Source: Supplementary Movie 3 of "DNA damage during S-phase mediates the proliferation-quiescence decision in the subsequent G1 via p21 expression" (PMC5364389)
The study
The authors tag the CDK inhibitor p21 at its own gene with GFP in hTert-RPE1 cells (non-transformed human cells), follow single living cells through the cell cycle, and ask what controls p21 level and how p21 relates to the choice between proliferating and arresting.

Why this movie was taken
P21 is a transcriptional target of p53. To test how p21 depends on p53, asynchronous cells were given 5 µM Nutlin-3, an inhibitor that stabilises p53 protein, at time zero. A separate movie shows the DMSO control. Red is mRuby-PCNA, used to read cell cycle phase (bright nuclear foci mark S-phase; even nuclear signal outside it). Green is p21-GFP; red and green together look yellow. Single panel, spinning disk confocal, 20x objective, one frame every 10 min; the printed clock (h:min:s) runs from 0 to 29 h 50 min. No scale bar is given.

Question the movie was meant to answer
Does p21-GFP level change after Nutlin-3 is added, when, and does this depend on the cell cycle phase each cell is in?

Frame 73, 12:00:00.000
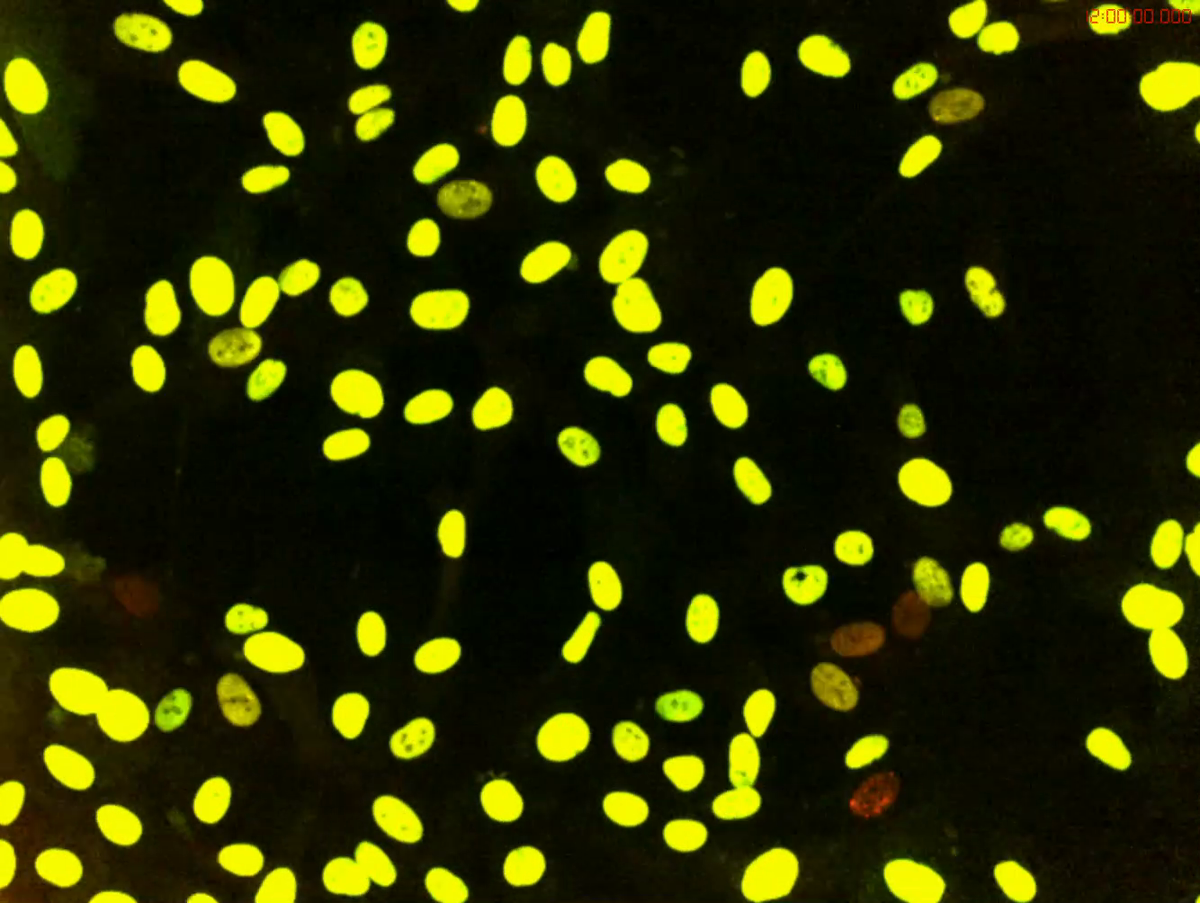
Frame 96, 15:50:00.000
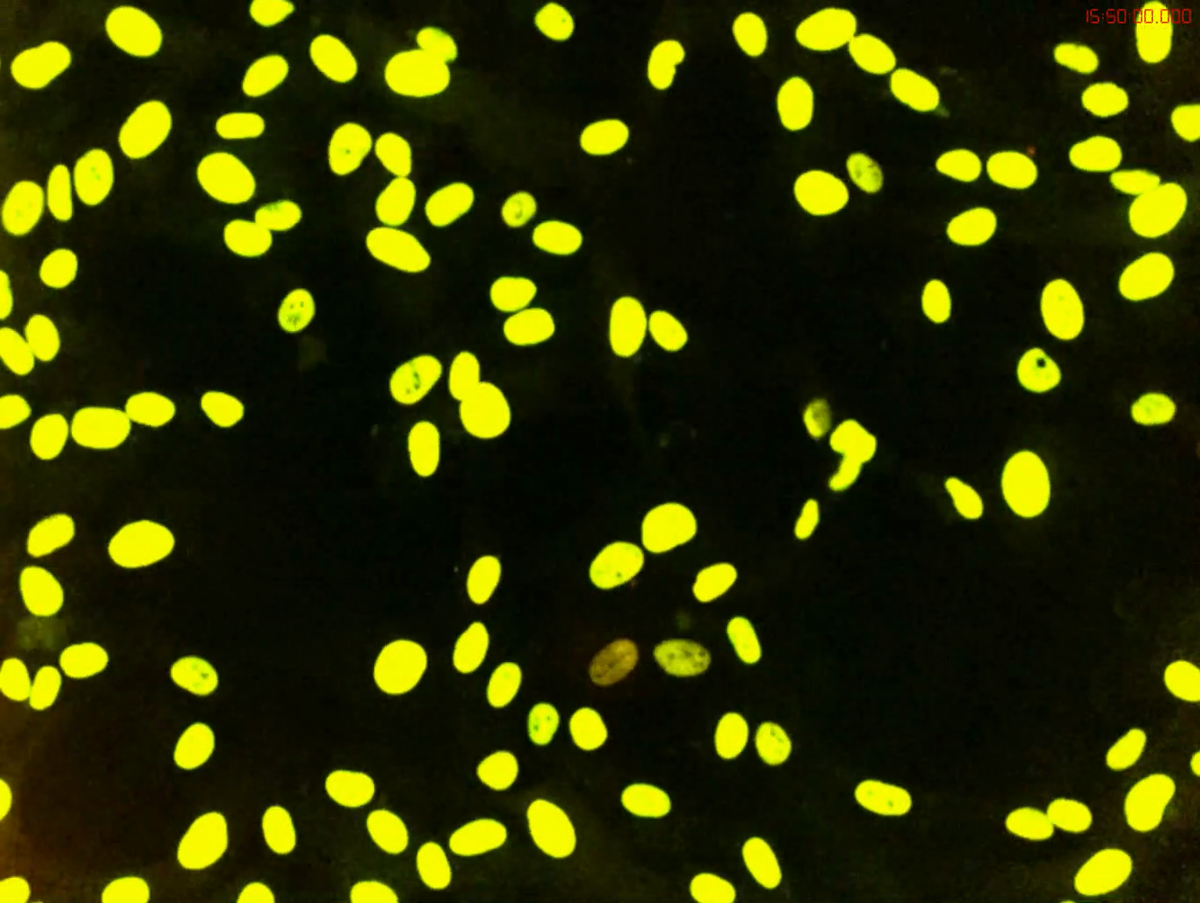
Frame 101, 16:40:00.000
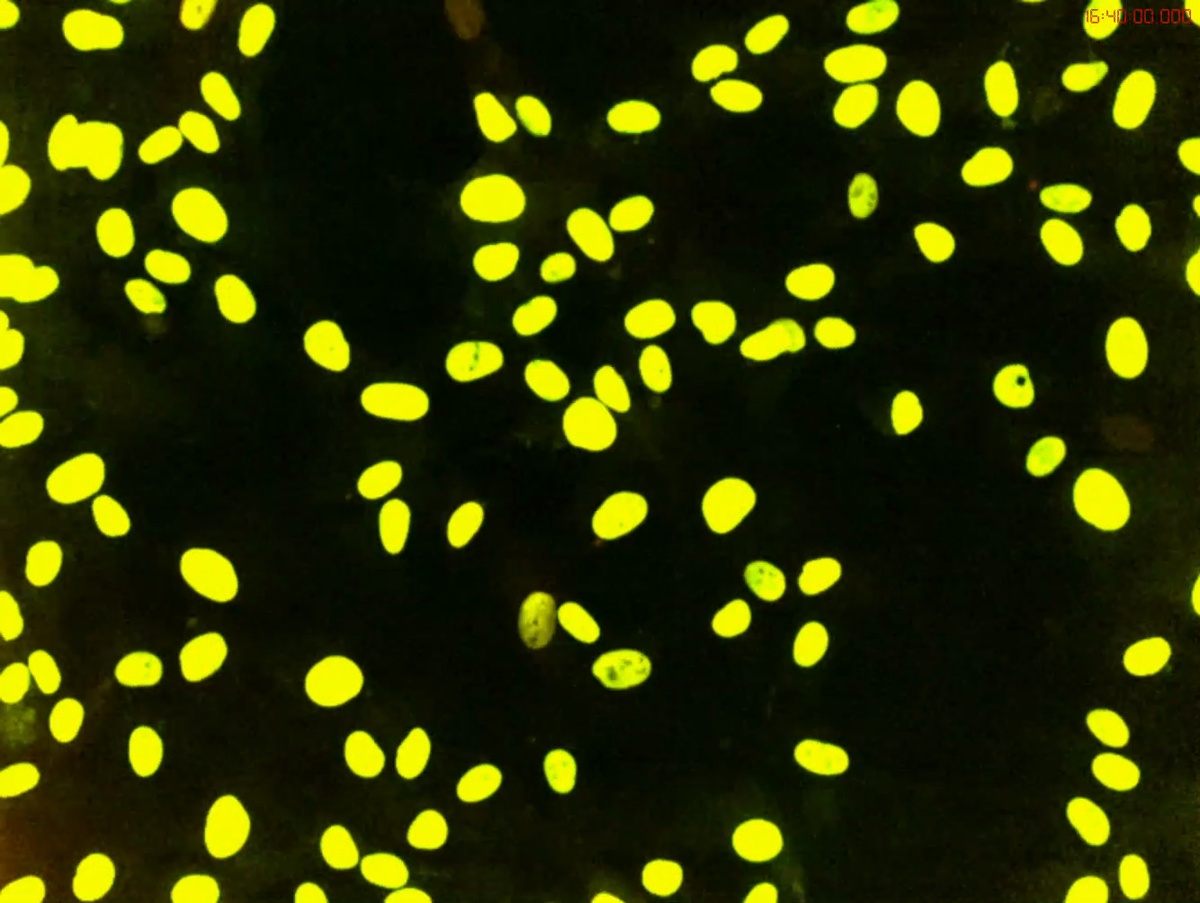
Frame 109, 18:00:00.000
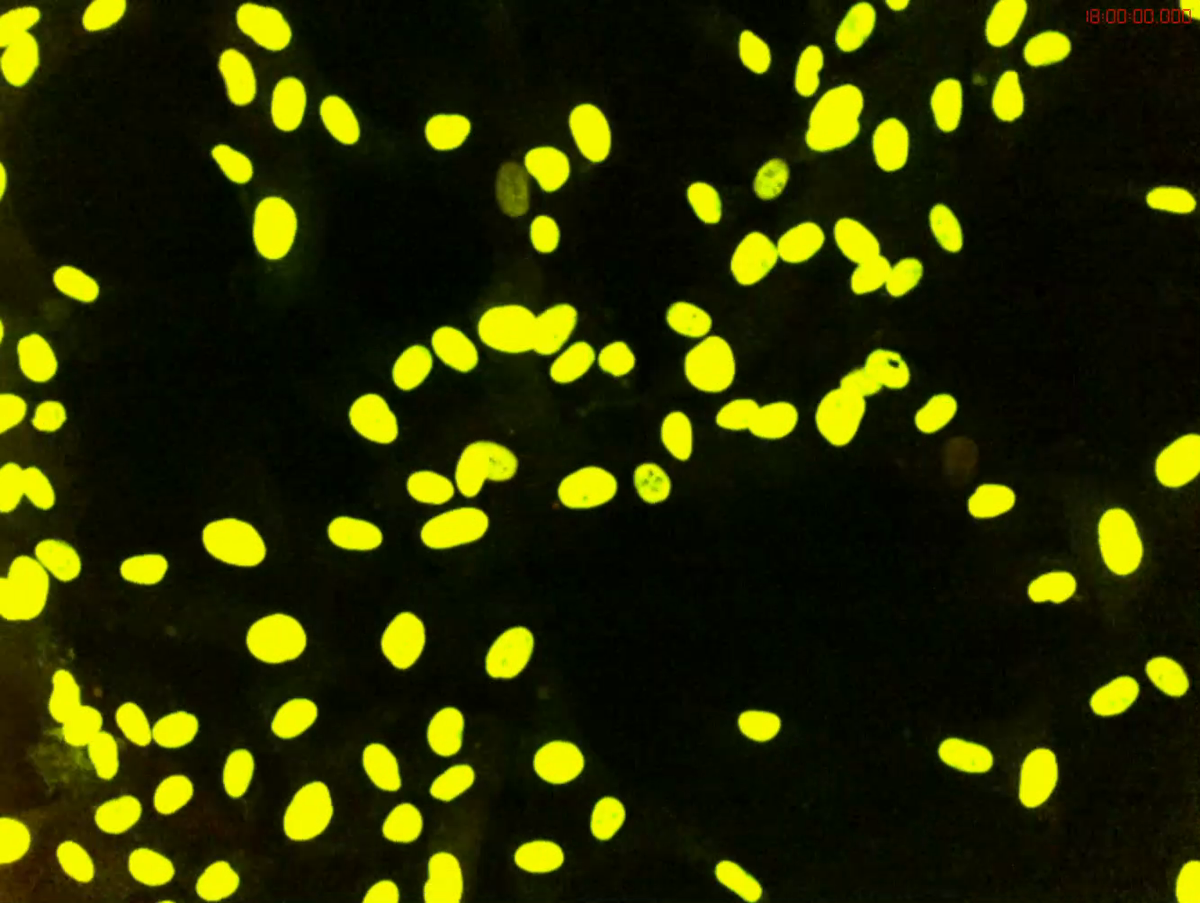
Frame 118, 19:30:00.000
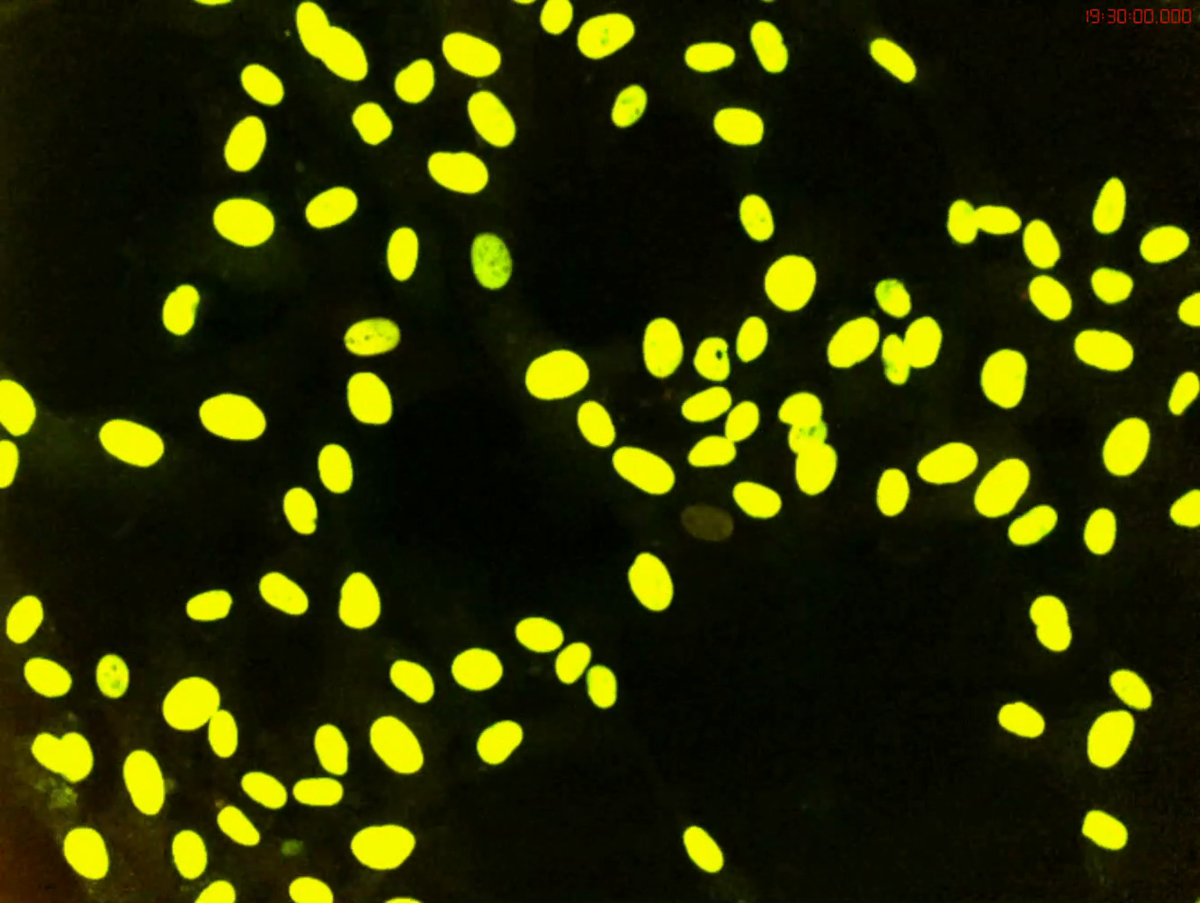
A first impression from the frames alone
The last holdout is delayed far longer than one normal S-phase would readily explain. Seen: a dim PCNA-dominated nucleus without resolved foci stays low in p21 until after 18:00, is a faint mixture by 19:30 and p21-dominated by 21:20. It was briefly out of view. Inference: if S-phase protection explains this, the cell either stayed in S-phase much longer than the several hours usual for this cell type, or entered S-phase well after its neighbours were p21-high. Otherwise it activated p53 late. As it responds, it turns weakly p21-dominated with little PCNA, unlike many earlier S-phase leavers that passed through a bright PCNA-rich mixed state. This favours a low-PCNA, non-replicating cell, although bleaching of mRuby over the movie also dims PCNA.

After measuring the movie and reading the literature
One smooth nucleus switches on p21 very late
After a drug that stabilises p53, one cell of the 27 low-p21 nuclei measured about four hours in kept the arrest protein p21 low until about 18 hours, with no coarse replication spots seen and a fading replication marker; why is untested.

What is missing comes first. No EdU, high-magnification PCNA or p53 readout exists for this movie, and the cell is outside the field for its first 3.5 h. Its phase, and the cause of its delay, are therefore untested. This is one cell in one movie.

Under Nutlin-3 almost every nucleus becomes p21-bright. The paper's rule is that G1 and G2 cells respond at once while S-phase cells wait until replication ends. The question is whether the last holdout fits.

The cell is real. I traced it from the left edge at 3:50 to 22:00. It was never fully lost: a sliver stays on the right border at 15:30-15:50, moving with its neighbour. Green is 1-8 up to 8:30, wavers between 13 and 39 until 19:30, then reaches 160 at 21:20 and 227 at 22:00. It was 1 of 27 measured low-p21 nuclei at 4:10; the other 26 dropped to 2 at 11:30 and none at 12:50 by my threshold. By eye one reddish nucleus lasts to about 13:00, and another late cell enters at about 16:30.

No coarse foci are seen from 4:20 to 19:30, while foci are plain in other cells, including one touching it. From 8 h its PCNA ranks lowest or nearly so, and it keeps falling, more than DMSO red suggests for bleaching.

Several measurements go the other way. At 4:10-6:50 its PCNA rank was ordinary. Two of two smooth, dim, p21-low nuclei that I could follow later formed foci, so smoothness does not exclude early S-phase. Both channels drop 40-45% at the edge passage. GFP leaks into red by about 0.7 (inferred). Its p21 ramp starts slower and ends faster than the single S-leaver compared.

I lean to a non-replicating cell with a delayed response (40%), barely ahead of a stalled or late S-phase (35%); a weak cell (15%) and an artefact (10%) remain. An ordinary S-phase fits poorly, since the latest S/G2 mark in Fig. 2c is near 11 h.

The paper reports the phase rule, but I found no such holdout in the passages read, Fig. 2 or the supplement text. Supp. Fig. 3d was read only through its legend. The source is the only paper I opened; five searches found no match. Cell-to-cell variation in p21 responses is familiar. This is a sound sighting and a modest lead.

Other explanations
1. Very slow or stalled S-phase, or late S entry, with CRL4-Cdt2 removing p21; about 35%. For: predicts low p21 directly; P stayed p21-low to about 10 h and Q for most of its track to 11:30, and both then showed foci. Against: no coarse pattern in about 15 h and PCNA falls.
2. Generally low expression in one unusual cell; about 15%. For: both reporters dim and fall together. Against: p21 reaches near saturation by 22:00. Its ramp is first slower (about 5 grey levels per frame, frames 116-123), then faster (about 16, frames 123-128) than the only S-leaver compared (P, about 10, frames 62-68, n=1, different mask).
3. Display, focus or identity artefact; about 10%. For: the 40-45% fall in both channels at the edge, GFP leakage, hand anchors. Against: border slivers join the track; even if broken, each segment (3:50-15:20; 16:00-22:00) is a late low-p21 nucleus.
The first reader's contrast with 'bright PCNA-rich mixed' cells is weakened, because much of the red of bright yellow cells is probably GFP leakage.

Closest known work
Nearest paper opened: PMC5364389 (the source, opened in part). Same cells and drug, low p21 until S exit. What is left as new is only one cell with no resolved foci whose p21 rises about 7 h later than the latest plotted S/G2 exit.
Seen only as search openings, not opened: PMC5464964 (endogenous PCNA tag reads cell cycle and transition to quiescence), PMC7000218 (zinc-deficient cells go quiescent or stall in S-phase), PMC10673849 (p53/p21 dynamics and single-cell proliferation heterogeneity). These are leads, not tests. Five searches gave no report of such a cell; this is a limited search.

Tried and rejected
Automatic tracking jumped to neighbours and was replaced by hand anchors. Identity swap at the right edge: tested with border slivers, judged unlikely. Field-wide dimming: tested, rejected. Bleaching as sole cause of PCNA loss: judged insufficient against DMSO, not excluded. A third comparator nucleus (S) was lost at frame 42 and gives no answer. The small p21 rise and fall at 10-16 h is reported but not interpreted (neighbour glare, shared fall in red). Possible birth just before 3:50 (area about 1390 to 1600 px, frames 26-30) is not claimed.

